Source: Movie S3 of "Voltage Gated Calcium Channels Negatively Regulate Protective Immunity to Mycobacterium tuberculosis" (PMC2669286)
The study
The authors use antibodies or siRNA against L-type and R-type voltage-gated calcium channels in mouse dendritic cells, macrophages and human blood mononuclear cells, and test what these channels do in calcium and immune responses to mycobacteria.

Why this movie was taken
It is one of three matching movies (no antibody, anti-L-type, anti-R-type). Here, dendritic cells differentiated from BALB/c mouse bone marrow with the M. tuberculosis protein CFP-10 were incubated for 1 h with an antibody meant to block the R-type channel, then loaded with the calcium dye Fluo-3-AM (green, brighter when calcium rises). Live laser-scanning confocal imaging, 60x objective, single panel, one frame every 2 s. The file shows recorded frames 7-55 (about 14 to 110 s). M. tuberculosis whole cell lysate (10 µg/ml) was added at recorded frame 15 (30 s), about the ninth frame of this file. No clock or scale bar.

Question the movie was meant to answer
With the R-type channel antibody present, does calcium signal in these cells change after the lysate is added, and if so when, in which cells and how much?

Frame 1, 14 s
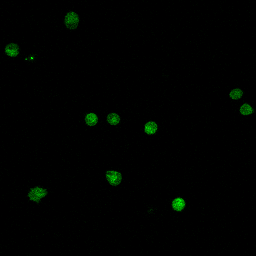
These are dendritic cells grown with a mycobacterial protein, sentinels that normally hold cytosolic calcium near 100 nM by pumping it out of the cell and into the endoplasmic reticulum. When pattern-recognition receptors meet microbial material, calcium can rise through release from those stores, entry through store-operated channels and, as this study asks, entry through voltage-gated channels. Such rises can feed into calcineurin, kinases and cytokine genes. The lysate, a mixture of mycobacterial proteins, lipids and glycans, will arrive at 30 s. An antibody against the R-type channel has been present for an hour, so the movie asks how calcium behaves with that channel presumably blocked.

For now the cells are unstimulated. Ten cells hold moderate Fluo-3 signal, so this is the baseline. They differ modestly, the cell at the lower edge being brightest; because Fluo-3 is a single-wavelength dye, this may reflect dye loading or thickness as much as resting calcium, and each cell is best compared with itself. Two cells are unevenly filled: the left-hand cell is dimmer in its upper part and the uppermost cell in its lower part, probably because dye is shared unevenly between nucleus, cytoplasm and organelles. Most are rounded, without long dendrites, while one at lower left has a ragged outline, probably ruffles or short protrusions. The small bright specks near the left-hand cell are probably a fragment or dye-filled vesicles rather than a responding cell.

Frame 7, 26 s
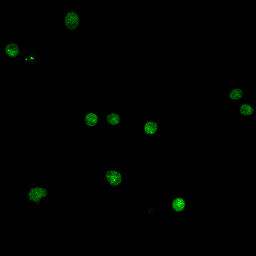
The dendritic cells are still at rest, and their calcium handling is in balance: over these 12 s, sampled every 2 s, all ten hold a nearly constant Fluo-3 signal, with no spike, oscillation or wave. Calcium leaking in from the medium and out of the stores is presumably being matched by pumps at the plasma membrane and endoplasmic reticulum. The grain inside each cell shifts from frame to frame without a lasting direction, as expected from detector noise, so I would not read it as local calcium release.

The ranking of the cells also holds, with the lower-edge cell still brightest, which fits stable differences in dye loading or resting calcium. The ragged cell at lower left changes its margin only slightly. This steadiness gives each cell its own reference before the lysate arrives at 30 s. It does not show whether the antibody blocks the R-type channel, since that channel may be closed at rest anyway.

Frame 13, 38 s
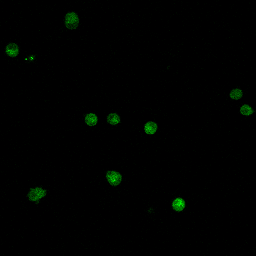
The dendritic cells have not raised their calcium in the first 8 s after lysate addition. All ten hold their baseline to 34 s, with no spike, no wave crossing a cell and no single early responder. Then, between 34 and 38 s, every cell dims together, by about 3-15%. The step is too abrupt and too widely shared to be ten cells pumping calcium out at once, and too abrupt for dye bleaching. The very faint signal of the surrounding medium drops at the same moment, by roughly a fifth across the whole field, while the bright specks do not dim. A disturbance of the bath or focus as the added liquid reaches the cells is therefore likelier, which would put its arrival nearer 36 s than 30 s; that timing is a guess.

This silence is still early evidence. The lysate must mix and diffuse to the cells, bind receptors and, if it uses a phospholipase C route, build up enough IP3 to open the stores, which can take seconds to tens of seconds. So a delayed response, no response, or lysate only just reaching the cells all remain possible. The ragged lower-left cell keeps its irregular margin without clear spreading or retraction, so there is no obvious shape response either.

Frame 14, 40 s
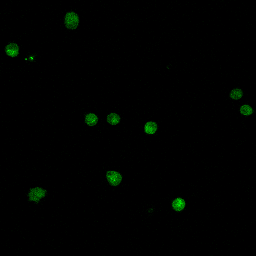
The first two dendritic cells begin to raise their calcium at 40 s, 10 s after the lysate was added. Between 38 and 40 s Fluo-3 climbs by about a quarter in both the left-hand cell and the uppermost cell, while most other cells stay within a few per cent of their level at 38 s. The step is small, but it rises above the shared dimming seen by 38 s, so a change in bath or focus does not explain it. Two cells rising while their neighbours stay flat points to calcium entering the cytosol of those cells.

Each keeps its own resting pattern as it brightens: the left-hand cell is still brighter in its lower half and the uppermost cell dimmer at its lower end. A rise that lifts the whole cell like this shows no preferred site of release or entry at this sampling rate. Calcium may simply have spread through a cell this small between frames.

The cause of the start is not visible. Store release through IP3 receptors or entry through membrane channels could begin this way, and an incomplete R-type block cannot be excluded. The other eight cells have not clearly joined, so either lysate has reached cells at different times or their signalling thresholds differ.

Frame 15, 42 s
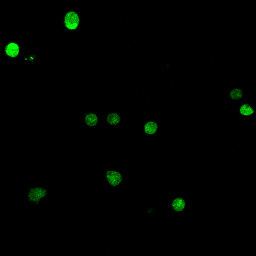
Three of the ten dendritic cells have now clearly raised their calcium, 12 s after lysate addition. Fluo-3 jumps to about three times resting level in the left-hand and uppermost cells, which had begun to brighten at 40 s, and to about twice resting level in the lower cell of the right-hand pair. The central cell may be starting too, with a small rise. The others, and the specks beside the left-hand cell, stay near their recent level, which rules out a change in illumination or detector gain.

The rise is uneven: the left-hand cell brightens most in its upper half, and the uppermost cell in its lower part, in each case the part that was dim at rest. The same inversion in two cells favours a compartment such as the nucleus, where dye behaves differently, over a chance release site. In heart cells a related dye, Fluo-4, has a lower apparent Kd in the nucleus (PMC6373492). One frame cannot settle it.

The paired cell's neighbour stays quiet, so lysate arrival alone is unlikely to set the timing; receptor number or store filling may differ between cells. The presumed R-type block does not prevent these rises, which could come from IP3-driven stores, other channels or incomplete block.

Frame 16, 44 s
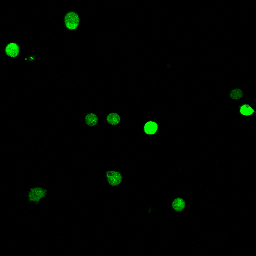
A fourth dendritic cell has now fired: the central cell, only slightly above baseline at 42 s, fills with Fluo-3 signal by 44 s. The lower cell of the right-hand pair completes the rise it had begun. A climb this steep suggests a self-amplifying process, probably IP3 receptors opening further as calcium rises, though a burst of entry through the plasma membrane could look similar. Both cells now saturate the detector over much of their area, so their true peaks and internal gradients are hidden; the paired cell keeps only a small dim patch near its upper edge, perhaps an organelle or dye-poor region.

The next cells are already starting. The nearer of the two cells left of the central cell rises by about two thirds, and the ragged lower-left cell, the cell between it and the lower-edge cell, and the farther left neighbour each rise by about a tenth to a fifth. Such small first steps before a steep climb fit a threshold that each cell reaches at its own time.

The uppermost cell already falls by about a sixth and the left-hand cell by less, as if pumps are starting to overtake supply. The lower-edge cell and the paired cell's close neighbour show no clear rise. Onsets therefore differ cell by cell, with no wave passing between the paired neighbours. Large rises clearly remain possible with the R-type antibody present.

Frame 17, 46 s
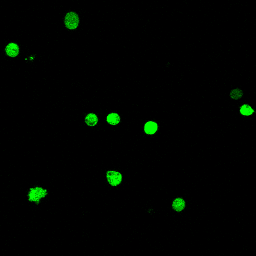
Calcium is now rising in almost all the dendritic cells. Four that had begun to brighten at 44 s climb steeply by 46 s: the ragged lower-left cell, the cell between it and the lower-edge cell, and the two neighbours left of the central cell, the leftmost of these more modestly. The lower-edge cell also takes its first step, rising by almost a third. That makes nine of ten with a rise under way within about 6 s, 10-16 s after lysate. Such clustering suggests a shared trigger, with receptor signalling crossing threshold at slightly different times in each cell. The four lie in one part of the field, so lysate mixing may also contribute.

The uppermost cell keeps dimming and the left-hand cell declines more slowly, strengthening the idea that pumps are removing calcium. The central and paired cells still saturate the dye signal.

Dark pockets persist in the cell between the ragged and lower-edge cells, probably dye-excluding vacuoles or endosomes. The ragged cell's protrusions stand out because Fluo-3 is brighter, without clear spreading. Only the upper cell of the right-hand pair remains unresponsive.

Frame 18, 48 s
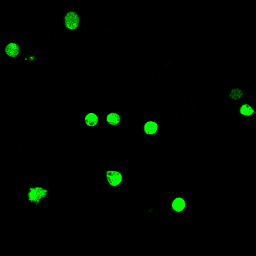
The lower-edge dendritic cell now completes its climb, going from a first small rise at 46 s to a saturated Fluo-3 signal by 48 s. Nine of ten cells have responded, with onsets spread over about 10-16 s after lysate. This cell was the brightest at rest yet the last to fire, so resting signal does not predict timing; receptor number or the speed of IP3 build-up are likelier causes, though uneven lysate mixing could contribute.

The uppermost cell has turned around: after falling at 44 and 46 s, its Fluo-3 signal rises again by about 15%, and the cells nearest it do not rise with it. Supply has overtaken the pumps a second time in this cell, through renewed store release or a fresh phase of entry; the dye cannot say which. The left-hand cell keeps declining meanwhile, so the two earliest responders have parted ways.

The leftmost of the two cells left of the central cell completes its rise, so its modest signal at 46 s was an early phase of the same steep climb. The cell between the ragged and lower-edge cells also brightens. In both, a broad region saturates while dim pockets remain to one side, perhaps a dye-rich nucleus beside dye-excluding organelles. Only the upper cell of the right-hand pair remains quiet.

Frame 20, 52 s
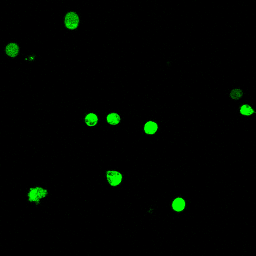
Recruitment is over and the dendritic cells now behave in three ways: the left-hand cell is clearing calcium, most responders hold it high, and the uppermost cell passes through a second peak. Its Fluo-3 signal goes on rising to 50 s, about a quarter above its low point at 46 s and close to its first peak, then slips by 52 s. Two peaks 8 s apart could be two rounds of IP3-driven release, or release followed by entry; neither can be identified here.

From 48 to 52 s, the left-hand cell's signal falls at each step but stays above baseline, and its bright upper half fades into an even signal. Its climb took about 4 s, but its fall has already lasted about 10 s, as expected if channels release calcium quickly and pumps remove it more slowly.

The central and lower-edge cells still saturate the detector over most of their area, which could hide a slow decline. The ragged cell and the two left neighbours slip by only a few per cent, so any clearance there is just starting. Continued store release or store-operated entry could sustain these levels.

The upper cell of the right-hand pair remains quiet 22 s after lysate. Its visible baseline shows that it contains dye, so weak receptor signalling or depleted stores are possible explanations.

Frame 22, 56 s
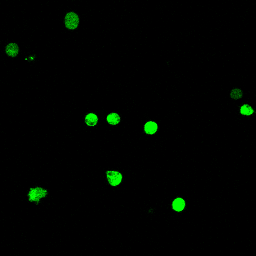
Calcium clearance is now spreading through the dendritic cells, but not simply in the order they fired. The uppermost cell's second rise ends: its Fluo-3 signal falls by about a quarter between 52 and 56 s, so supply has weakened enough for pumps to win, and its lower end, so bright at both peaks, is now only slightly brighter than its upper end. The left-hand cell fades further, and its lower half is again the brighter one, as before the lysate. In both cells the part that was dim at rest brightened most when calcium was high, which favours a fixed difference in dye or compartments, perhaps a nucleus, over a lasting local source.

The ragged cell is also dimming, by about a tenth since 52 s. The lower paired cell, which fired within about 2 s of the two declining cells, remains high, so onset time alone does not set duration; store content, continued entry or pump capacity may differ. The central and lower-edge cells still saturate the detector over most of their area. The upper paired cell stays at baseline 26 s after lysate.

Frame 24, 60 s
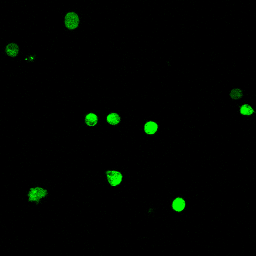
The dendritic cells keep moving from calcium release into clearance, and the ragged lower-left cell now leads it. Its Fluo-3 signal falls by about a tenth at both 58 and 60 s. The nearer neighbour left of the central cell also fades a little, and its saturated area shrinks. The upper quiet cell of the right-hand pair barely changes, so shared bleaching is unlikely to explain these falls; pumps returning calcium to the stores or expelling it, as release weakens, fit better.

The left-hand cell drops by almost a fifth and is now close to its resting signal, about 18 s after its peak, the first cell to recover. The uppermost cell levels off well above rest after its second peak, so some supply must still be meeting its pumps. The lower paired cell and the cell between the ragged and lower-edge cells remain high but have begun to decline by a few per cent. The central and lower-edge cells still largely saturate the detector, though the saturated area of each has started to shrink, the first hint of falling calcium there. The quiet cell remains unresponsive 30 s after lysate.

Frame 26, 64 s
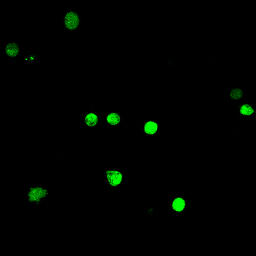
The dendritic cells continue to clear calcium at very different rates, even among cells that fired together. Of the four that climbed steeply at 46 s, the ragged cell has fallen furthest, with Fluo-3 dropping again at 62 and 64 s. The two neighbours left of the central cell fade more slowly, and the cell between the ragged and lower-edge cells more slowly still, its dim pockets widening as its saturated area shrinks. Since these four fired within about 2 s of each other, time since firing cannot explain the spread. A lower peak, more pumps or less continued entry could each favour the ragged cell; its folded surface may also give it more membrane for calcium export, though that is a guess.

The uppermost cell is still losing signal after its second peak, by about a tenth here, while the left-hand cell is level near rest. The central and lower-edge cells still saturate over much of their area, but that area keeps shrinking in both. The upper paired cell stays at baseline 34 s after lysate. Apart from the uppermost cell's two peaks, each response so far is one transient or sustained rise, so repeated oscillation is not the rule here.

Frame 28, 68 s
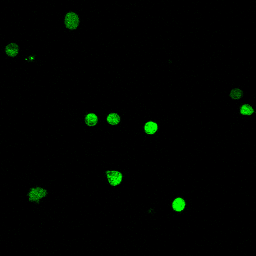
Calcium clearance is slowing in the left-hand and uppermost dendritic cells, which fell first, while the late-declining cells join in. The cell between the ragged and lower-edge cells shows this best: its solid saturated area breaks into a mottled pattern by 68 s, so Fluo-3 is dropping back into the detector's range. The nearer neighbour left of the central cell also fades, and the lower paired cell loses about a tenth. The central cell shows texture at 68 s, and its saturated area has shrunk to about half of what it was, so its decline is now plain; the lower-edge cell still saturates over more of its area, but is also losing it.

The ragged cell goes on falling, by about 15%, though less steeply than before, and the uppermost and left-hand cells are nearly level, the uppermost well above rest. Such a slow tail could mean that weak store-operated entry, which carries much of the response to microbial ligands in human dendritic cells (PMC3659124), now nearly balances the pumps. Mitochondria might also contribute: in other cells they absorb calcium at the peak and release it slowly afterwards. Fluo-3 cannot separate these.

The upper paired cell stays at baseline 38 s after lysate.

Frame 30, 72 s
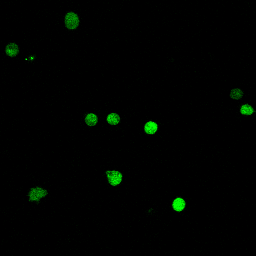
The central dendritic cell is now clearly clearing calcium: the texture seen at 68 s persists at 70 s and spreads by 72 s as its Fluo-3 signal drops back into the detector's range. It fired at 44 s and its saturated area began to shrink only around 56-60 s, so its calcium stayed above the detector's limit for some 12-16 s or more before any fall could show. The true decline may have begun earlier, unseen. The lower-edge cell is following, with its saturated area now about half of its maximum.

The clearest fall is in the leftmost of the two cells left of the central cell, which loses about a quarter of its signal in 4 s. Its brighter upper region fades, and by 72 s it is slightly dimmer than its nearer neighbour, which loses about an eighth. As in the left-hand cell, the bright region fades with the overall signal. This again fits a dye-rich compartment, perhaps the nucleus, better than a persistent local source.

The cell between the ragged and lower-edge cells and the lower paired cell each lose more than a tenth, the ragged cell rather less, and the left-hand cell is level near rest. The upper paired cell remains at baseline 42 s after lysate.

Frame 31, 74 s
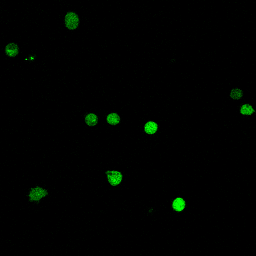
The dendritic cells continue the same clearance, and even one 2 s step is now measurable in the late decliners. The central cell loses several per cent more Fluo-3 signal and its last solid bright area breaks up, so its calcium is now falling within the detector's range. Of the two neighbours to its left, the farther drops by about an eighth and the nearer by about half as much. The lower paired cell and the cell between the ragged and lower-edge cells also slip. The left-hand and ragged cells, already close to their resting signal, are level within the flicker, so the rate of fall goes with how much calcium is left to clear, as expected of pumps that work faster when calcium is high.

The lower-edge cell, last to fire, is the slowest to clear. About a quarter of its area still saturates, 26 s after it reached that level, while almost none of the central cell does. Continued supply or heavy dye loading could explain this. The upper paired cell stays at baseline 44 s after lysate.

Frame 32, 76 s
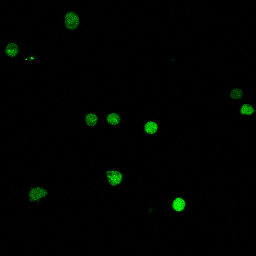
The central dendritic cell takes one of its largest single drops here: its Fluo-3 signal falls by about an eighth between 74 and 76 s and no part of it saturates any longer, so pumps are now clearly outrunning supply. Both left neighbours fall by about a tenth, and the cell between the ragged and lower-edge cells by rather less, so these late decliners are clearing together. The left-hand and ragged cells are level within the flicker. The lower-edge cell remains the brightest, but less than a fifth of its area still saturates, so its fall has become visible.

The upper paired cell stays at baseline 46 s after lysate. Recovery differs between cells: the ragged, left-hand and farther left cells are close to their resting signal, while the other six responders remain well above it. Slow pumping or a small continuing entry could each account for those six.

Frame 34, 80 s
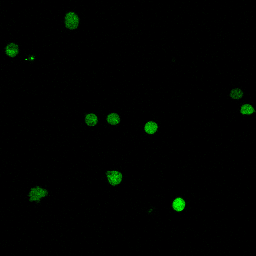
The central dendritic cell keeps clearing calcium: its Fluo-3 signal falls again at 78 and 80 s, by about a sixth in all, and is now graded across the whole cell, where much of it was saturated 10-12 s ago. It is repeating, late, the decline the early cells went through, so its long plateau probably reflects a delayed weakening of supply, or a peak so far above saturation that the start of the fall was hidden, and not a failure to clear.

Its nearer left neighbour falls about as fast, and the cell between the ragged and lower-edge cells by about a seventh; the lower paired cell dims too. The farther left neighbour, the left-hand cell and the ragged cell are level within the flicker, which argues against bleaching as the main cause of the larger falls. The lower-edge cell remains the brightest, but only about an eighth of its area still saturates, so its calcium is clearly declining, well behind the central cell.

The ragged cell's short lower protrusion, plain at rest, is fainter relative to the cell body, perhaps because it is withdrawing. The upper paired cell stays at baseline 50 s after lysate.

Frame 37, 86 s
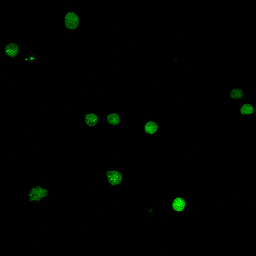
The late-declining dendritic cells are still losing calcium at similar rates. The central cell, its nearer left neighbour, the cell between the ragged and lower-edge cells and the lower paired cell each drop by about a tenth to a sixth in Fluo-3 signal between 80 and 86 s. The nearer neighbour fades until it is about as dim as the farther left cell, which stays level. Equal brightness is not equal recovery, though: the farther cell is now slightly below its own resting signal, while the nearer one is still a little above its own, so different dye loading must be behind the match.

The left-hand and ragged cells barely change. The lower-edge cell remains brightest but has become textured, with well under a tenth of its area still saturated about 38 s after reaching that level, so its slow decline is real.

The ragged cell's lower protrusion can barely be seen by 86 s although its body has kept its brightness, so it has probably withdrawn that protrusion, or it has left the optical section. The upper paired cell remains at baseline 56 s after lysate. A delayed first response in that cell is becoming less likely, but is not excluded.

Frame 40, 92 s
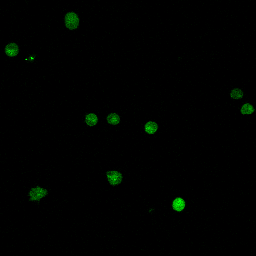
The dendritic cells are now mostly in the slow tail of clearance, with several late decliners still losing calcium. The lower paired cell, the nearer left neighbour, the cell between the ragged and lower-edge cells and the lower-edge cell each lose roughly a tenth of their Fluo-3 signal between 86 and 92 s. The central cell falls to 90 s and then holds, by now close to its resting signal. The lower paired cell began its steep rise at 42 s with the two earliest responders yet is still losing calcium about 50 s later, so these cells differ in how long supply lasts or how fast pumps work, even when they start together. The lower-edge cell remains brightest, but its saturated area is almost gone.

The left-hand cell and the farther left neighbour stay within the flicker, and the uppermost cell stays somewhat above its resting level. The upper paired cell stays at baseline 62 s after lysate; its steadiness shows that bleaching adds little to the falls elsewhere.

The lower paired cell also begins to change its outline, its lower margin flattening and its body shifting slightly. Whether this follows from its calcium rise cannot be told, since the cell was tapered at rest too.

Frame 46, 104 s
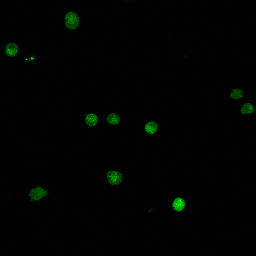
The dendritic cells have settled into the slow tail of their calcium response, with small further losses over these 12 s. The lower paired cell shows the most convincing fall: its Fluo-3 signal drops by almost a fifth and by 104 s is back near its own level before it fired. Pumps have therefore cleared its load only about a minute after it rose. The lower-edge and ragged cells lose roughly a tenth, and the cell between them a little less; the other responders stay close to level.

The lower-edge cell remains brightest, but it is mottled and barely saturated, so its calcium has come down, if more slowly than elsewhere. Because it was also brightest at rest, heavy dye loading could account for part of this apparent persistence.

The lower paired cell goes on changing shape: its lower margin becomes concave and its body moves a little, giving it a bean-like outline by 104 s. Cells of this type can crawl, so this is probably movement of the living cell.

The upper paired cell stays at baseline 74 s after lysate. The long tail fits weak continuing entry or slow pumping. What the R-type antibody adds to the size or duration of the response can only be judged against cells without it.

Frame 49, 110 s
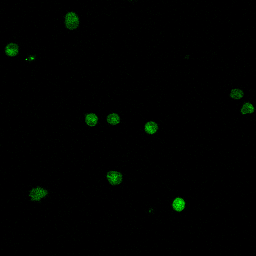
The dendritic cells end the recording close to a new balance, with calcium entering the cytosol about as fast as pumps remove it. From 104 to 110 s, all nine responders hold Fluo-3 within the flicker. The uppermost and lower-edge cells are still about a quarter above their signal just before firing and the left-hand cell slightly so, while the other six are within about a tenth of it, so recovery is nearly complete in most. The lower-edge cell stays brightest. The upper paired cell is still at baseline 80 s after lysate.

With the R-type antibody present, then, nine of ten cells made a large rise, starting about 10-16 s after lysate. Eight made one rise each and recovered at different rates; the uppermost cell peaked twice, 8 s apart. Saturation hides the true peaks. In the matching movie without antibody, no cell shows a comparable rise after lysate, so the antibody goes with a larger response rather than a smaller one. Later papers from the same group say that inhibiting L- or R-type channels increases calcium influx in infected dendritic cells (PMC4010530). How a channel block could release such a signal is not shown here, and one field per condition cannot exclude an effect of adding liquid or of the antibody itself.

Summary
Resting dendritic cells keep cytosolic calcium low by balancing leak against pumps. Microbial products can raise it by releasing stores or opening plasma membrane channels, and pumps then restore it. All ten cells stayed quiet from 14 to 38 s; a shared dimming at 36-38 s, with the medium dimming too, probably marks liquid reaching the cells. Nine then fired asynchronously: the left-hand and uppermost cells from 40 s, the lower paired cell by 42 s, the central cell and first steps in four others by 44 s, and the lower-edge cell from 46 s. Each steep rise took about 2-4 s, which suggests self-amplifying release or a burst of entry; Fluo-3 cannot tell which. Clearance was slower and varied: the left-hand cell was near rest by 60 s, the central cell lost its last saturated area by 76 s and the lower-edge cell declined more slowly still. The uppermost cell fell to 46 s, rose to a second peak at 50 s and then cleared; no other cell fired twice.

By 110 s most responders were within about a tenth of their signal just before firing. Only the uppermost and lower-edge cells stayed about a quarter above it, and the left-hand cell slightly. The ragged cell probably withdrew a short protrusion, and the lower paired cell became bean-shaped.

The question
Yes, calcium signal clearly changes after lysate with the R-type antibody present: frames at 40-48 s show nine of ten cells rising, starting about 10-16 s after addition, while the upper paired cell stays at baseline to 110 s. Average signal over each responding cell rises to roughly 1.8-3 times rest, but most cells saturate in part, so true peaks and absolute calcium are unknown. Frames from 48 to 110 s show decline at different rates.

The companion movies give the comparison. Without antibody, none of about 24 cells made a comparable rise over the same time, the largest sustained change being about 20%. With the anti-L-type antibody, eight of nine cells rose and three stayed high to the end. So the antibodies go with larger responses, as later papers from this group state for L- and R-type inhibition (PMC4010530, PMC5056721). This is one field per condition, and the untreated cells look patchier and dimmer, so the difference is suggestive. The movies do not show whether the channel was blocked; a non-blocking antibody and a vehicle control would test that.

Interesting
1. The upper paired cell never responds, although its close neighbour fires. It may have few receptors, empty stores or a different maturation state. The lack of response is clear but the cause unknown, and this is one cell. Later ionomycin or ATP would test dye and calcium competence; staining would test receptors and maturation.

2. The uppermost cell peaks twice, at 42 and 50 s, while the left-hand cell, which began with it, only declines. A second round of store release or a later phase of entry could do this. I am fairly sure of the second rise, less of its cause. Removing external calcium, or blocking IP3 receptors or store-operated channels, would separate these; a ratiometric dye at lower gain would show whether other cells hid a second peak under saturation.

3. In the left-hand and uppermost cells, the part that is dim at rest brightens most at the peak, then the resting pattern returns, by about 56-60 s in the first and later in the second. A nucleus with different dye behaviour could explain this, as could local release. The reversal is real in both cells, but its meaning is a guess. A nuclear stain with compartment-targeted calcium sensors and faster imaging would distinguish them.

